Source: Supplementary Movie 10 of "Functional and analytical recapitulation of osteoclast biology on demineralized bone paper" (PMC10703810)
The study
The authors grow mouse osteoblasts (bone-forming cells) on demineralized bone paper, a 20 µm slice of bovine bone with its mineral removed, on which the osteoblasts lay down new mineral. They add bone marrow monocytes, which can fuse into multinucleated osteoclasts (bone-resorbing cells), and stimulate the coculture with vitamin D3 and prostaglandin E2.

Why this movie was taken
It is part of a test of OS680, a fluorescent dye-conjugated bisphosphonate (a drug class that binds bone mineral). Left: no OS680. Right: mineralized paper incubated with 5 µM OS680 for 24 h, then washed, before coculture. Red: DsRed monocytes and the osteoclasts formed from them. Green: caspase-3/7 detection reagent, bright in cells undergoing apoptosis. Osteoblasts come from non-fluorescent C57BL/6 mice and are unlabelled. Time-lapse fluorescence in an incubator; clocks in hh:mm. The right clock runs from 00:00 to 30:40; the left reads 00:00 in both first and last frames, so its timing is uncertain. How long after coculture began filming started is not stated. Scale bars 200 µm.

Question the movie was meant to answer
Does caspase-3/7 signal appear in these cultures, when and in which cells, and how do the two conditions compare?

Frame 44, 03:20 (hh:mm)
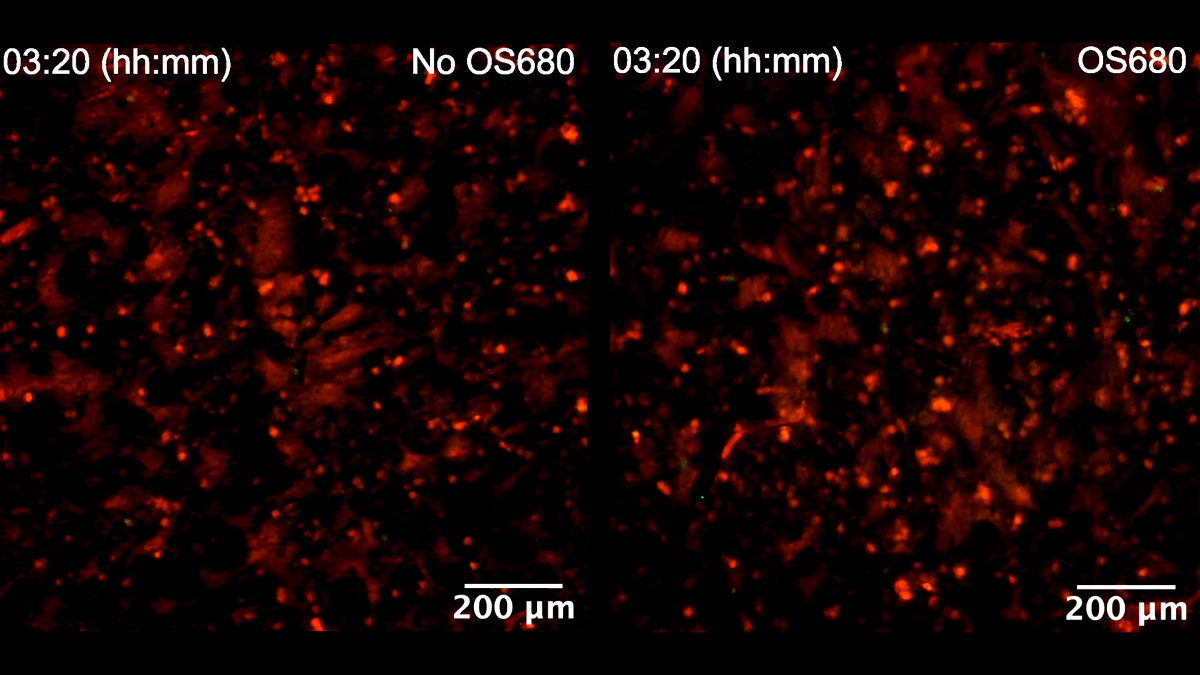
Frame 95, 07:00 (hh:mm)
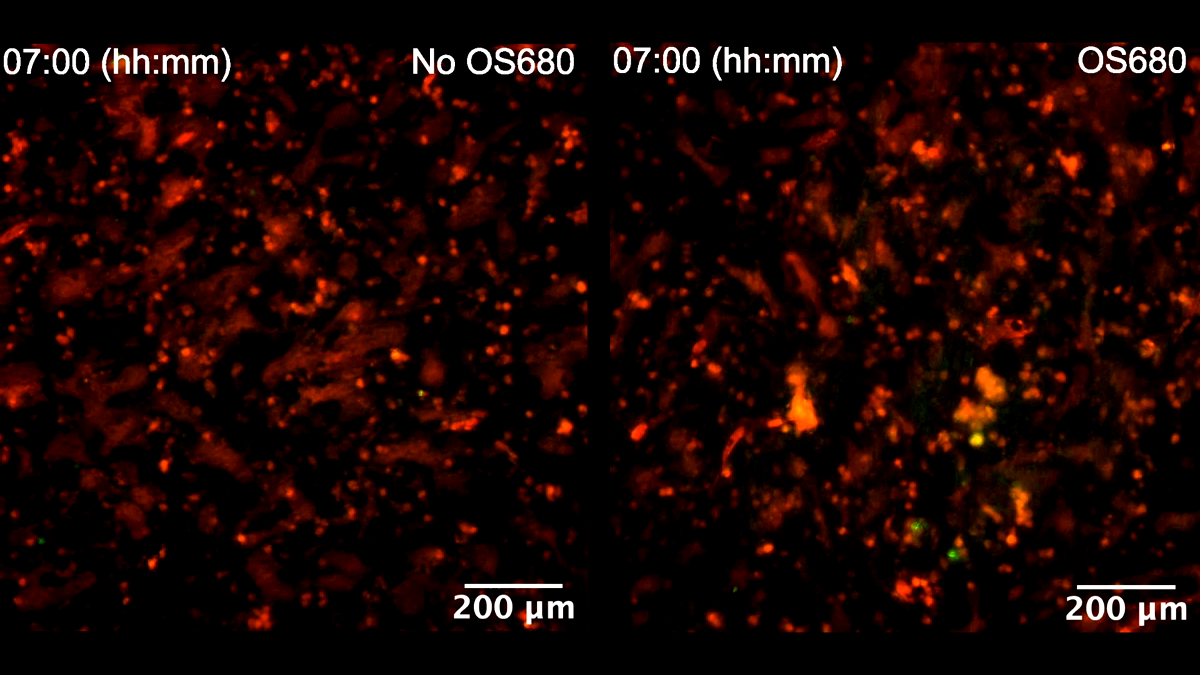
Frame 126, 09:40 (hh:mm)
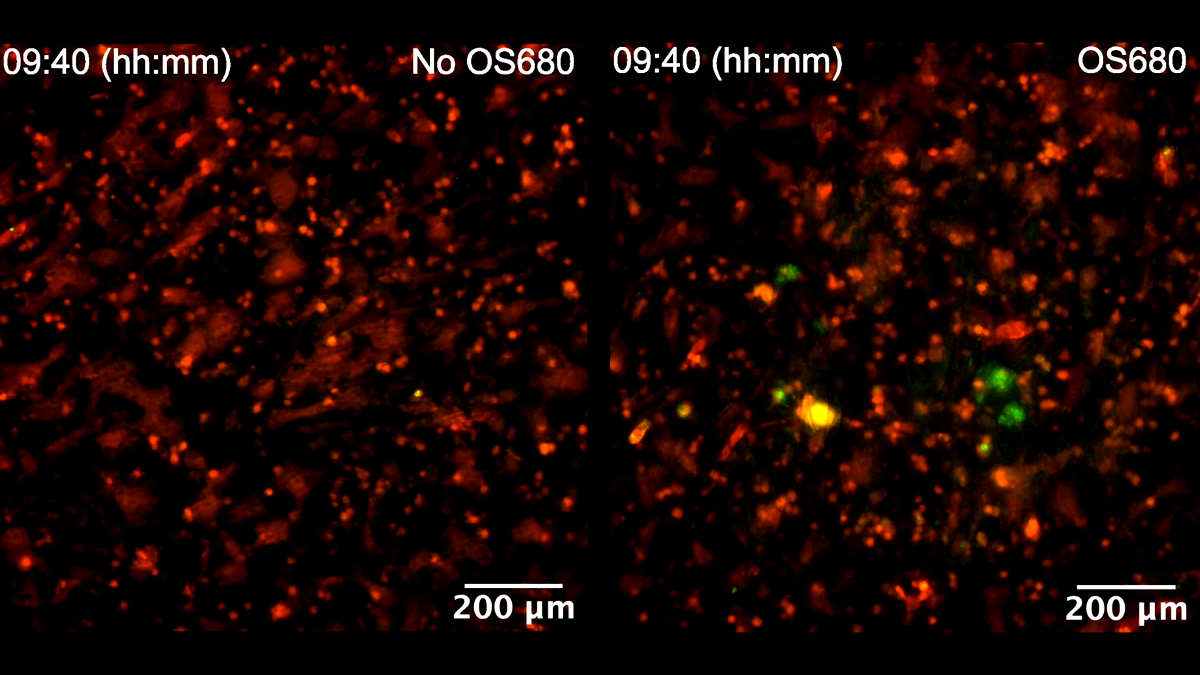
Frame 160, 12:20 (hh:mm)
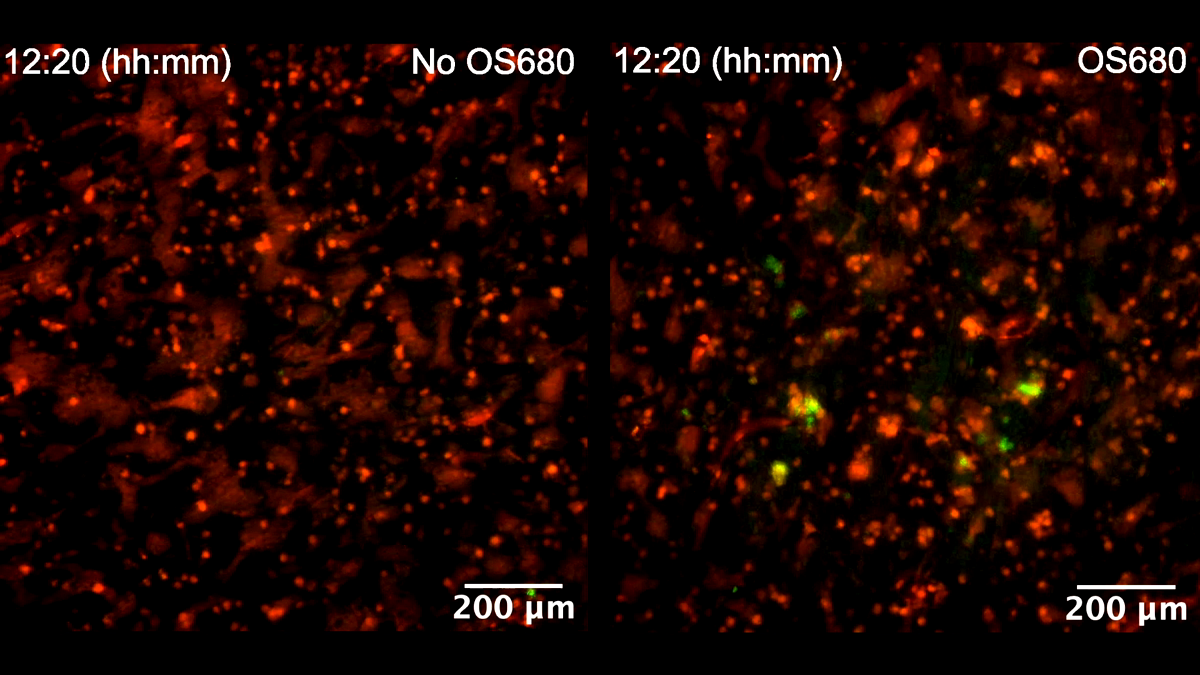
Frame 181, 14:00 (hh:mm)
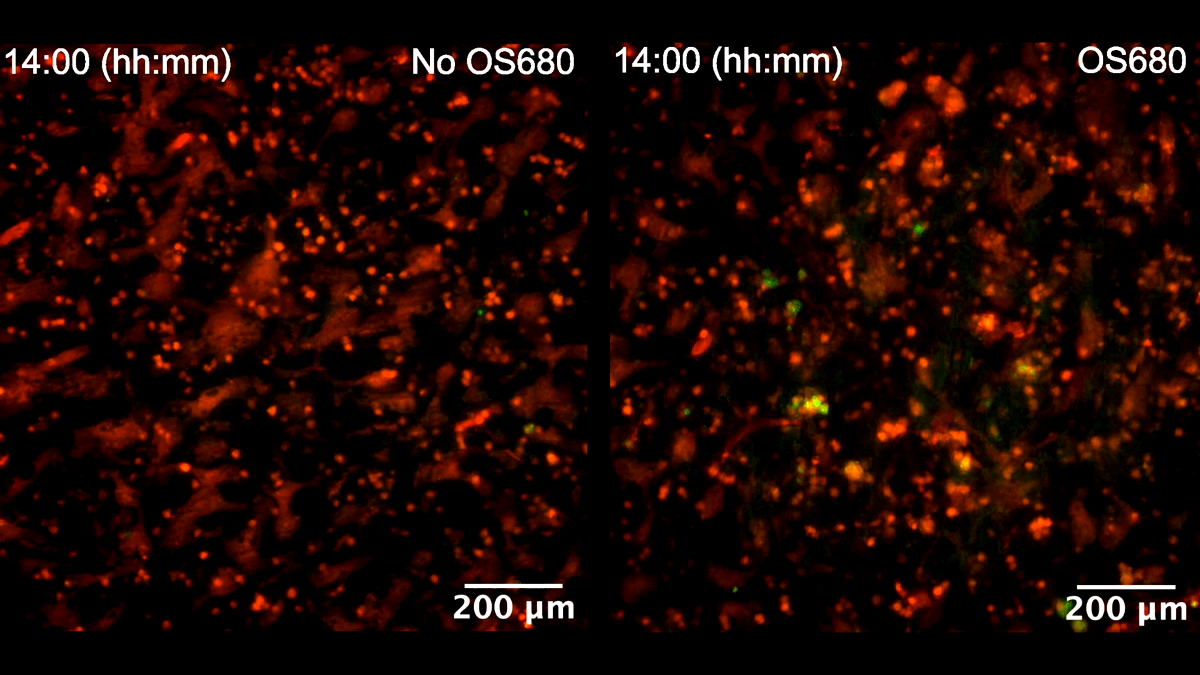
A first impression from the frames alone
Time from executioner-caspase signal to DsRed loss varies from about 20 minutes to nearly three hours. Seen: dying DsRed cells usually end with abrupt DsRed loss while caspase-3/7 signal remains, but the delay differs widely. The large left body is strongly positive by about 08:00 and loses most DsRed only at 10:40. The left-edge cell at 15:20-16:00 and the lower-right cell at 25:20-26:00 take 20-40 minutes. Established: soluble protein leaks once an apoptotic cell's membrane fails (secondary necrosis). Inference: osteoclast-lineage cells differ in how long they stay sealed after activation, perhaps with size, nuclear number, drug load or neighbours. This would affect how much content leaks onto bone before clearance.

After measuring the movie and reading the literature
Dying osteoclast-lineage cells empty after variable delays
In 17 hand-checked dying cells of the osteoclast lineage, the red protein disappeared between about 40 minutes and 3 hours 40 minutes after the death-enzyme signal appeared (0 to about 3 hours by a stricter onset rule); that this is leakage through a failed membrane was not tested.

The deciding test, entry of a membrane-impermeant dye, cannot be run on this movie. What follows is therefore about timing; leakage is inferred.

When an osteoclast-lineage cell dies here, caspase-3/7 green rises and later the red cytoplasmic protein disappears. The first reader said the gap varies widely. It does. The movie has 93 real images, 20 minutes apart. In 17 hand-checked cells (14 OS680, 3 control), chosen because they lost red, a flat cell rounds and brightens, turns green, and then loses red. The red fall was abrupt in 15 of 17. The wait was 40-220 minutes by the most sensitive onset rule and 0-200 by the half-maximum rule. Nine isolated cells keep an SD of 45 minutes under each rule, against about 8 expected from sampling.

The left-edge and lower-right cells are fast (40 minutes or less); the right-hand upper body (140-160) and upper-left cell (80-120) are slow. The large left body looks slowest, but is saturated and probably composite.

Several measurements narrow the claim. Only 23 of 35 caspase-positive red tracks in the OS680 panel, and 3 of 6 in the control, showed the sharp red loss, so 'usually' means about two thirds, under drug. Green does not simply remain: at red loss it rose in 7, held in 4 and fell over 20% in 5 of 16. In some fast cells green was still rising, so their onset is less certain.

Bleed-through was subtracted. Rounding, which needs no caspase dye, gives a similarly variable wait (60-260 minutes, 16 cells), though it shares its endpoint with the first clock. The best reading is apoptosis passing to secondary necrosis at variable times; partial fragmentation or removal remains the main rival.

What sets the delay is unknown. Size shows a non-significant trend with counter-examples. Three control cells also vary, weak evidence against drug load as sole cause. Nuclear number and effects on bone are untested.

The source paper prints one fast example in Fig. 7D(iii) without comment on leakage. The text passages and supplementary legends read give no interval; supplementary images could not be displayed. Nearest known work shows propidium iodide entry delayed after caspase signal in prostate cells. What is left as new is a per-cell range in 17 osteoclast-lineage cells using a proxy: a new instance of a known process. Its use is cautionary: loss of a fluorescent protein can date death hours after caspase activation.

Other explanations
1. Overlapping or merged cells. For: A is composite; neighbours inflate Q, J, L1. Against: 9 isolated cells still span 40-160 min. Whole spread 0.08; lengthening of A about 0.4.

2. Dye kinetics, bleed-through or threshold. For: bleed is substantial, and green is still rising at red loss in the fast cells LE, UF, LR, so their onset or plateau may be mis-set, and chromatin may take more dye at lysis. Against: three rules and the rounding clock all vary. Whole spread 0.07.

3. Red loss by fragmentation, detachment, z-motion or engulfment. For: green fell over 20% too in 5/16; red neighbours crowd remnants; D sits beside an orange companion. Against: green rose or held in 11/16 at red loss; red cells without green rarely drop (1/629 and 7/562 steps). 0.15.

4. Bleaching or display rescaling. Against: single cells at different times among unchanged neighbours. Below 0.02.

5. Two death modes (fast GSDME-driven versus slow lysis), a possible cause of the variation within the main explanation. No marker; n too small to separate two modes from a continuum. 0.15.

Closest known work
Nearest: PMC6994697 (passages opened). Same: CellEvent caspase-3/7 plus propidium iodide time-lapse; states apoptotic cells show PI onset delayed after caspase, and attributes a steep mass fall to post-apoptotic rupture. Differs: prostate lines, a true membrane dye, averaged curves; passages read give no per-cell spread of the delay. Left as new: a per-cell range of the delay in osteoclast-lineage cells on mineralized matrix (17 cells), with DsRed loss as a proxy.

PMC5216131 (passages opened): caspase-3-cleaved DFNA5/GSDME drives secondary necrosis in mouse bone-marrow macrophages. Nearest lineage; no such interval in passages read.

PMC8720079 (passages opened): heterogeneous dextran release in secondary necrosis; L929, population level.

PMC8289853 (opened), PMC12697764 (opened), PMC6288192 (opened): dye choice and GSDME dependence of secondary necrosis.

PMC5682879 (not opened, abstract): death and lysis separable in single macrophages in pyroptosis. PMC9861131 (not opened, abstract): OPG-induced osteoclast pyroptosis.

Searches 20-23, 27-29, 32, 37 found no osteoclast per-cell interval; titles and abstracts of open papers only.

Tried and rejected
Size as cause: not significant, with counter-examples. Time in movie: rho -0.08 to -0.25, n.s.. Drug as sole cause: 3 controls vary too. Movie 9 as replicate: unsuitable. Cell F: counted in a check, dropped from a check, because red returned at k33. Automatic rounding times for E2, P3, J, L1 and A may be early. C not timed. The low-green frame test found none though two left images lack green by eye, so its negative is not used. My first draft said green holds or rises at red loss; a check shows it fell over 20% in 5/16, so this was corrected.

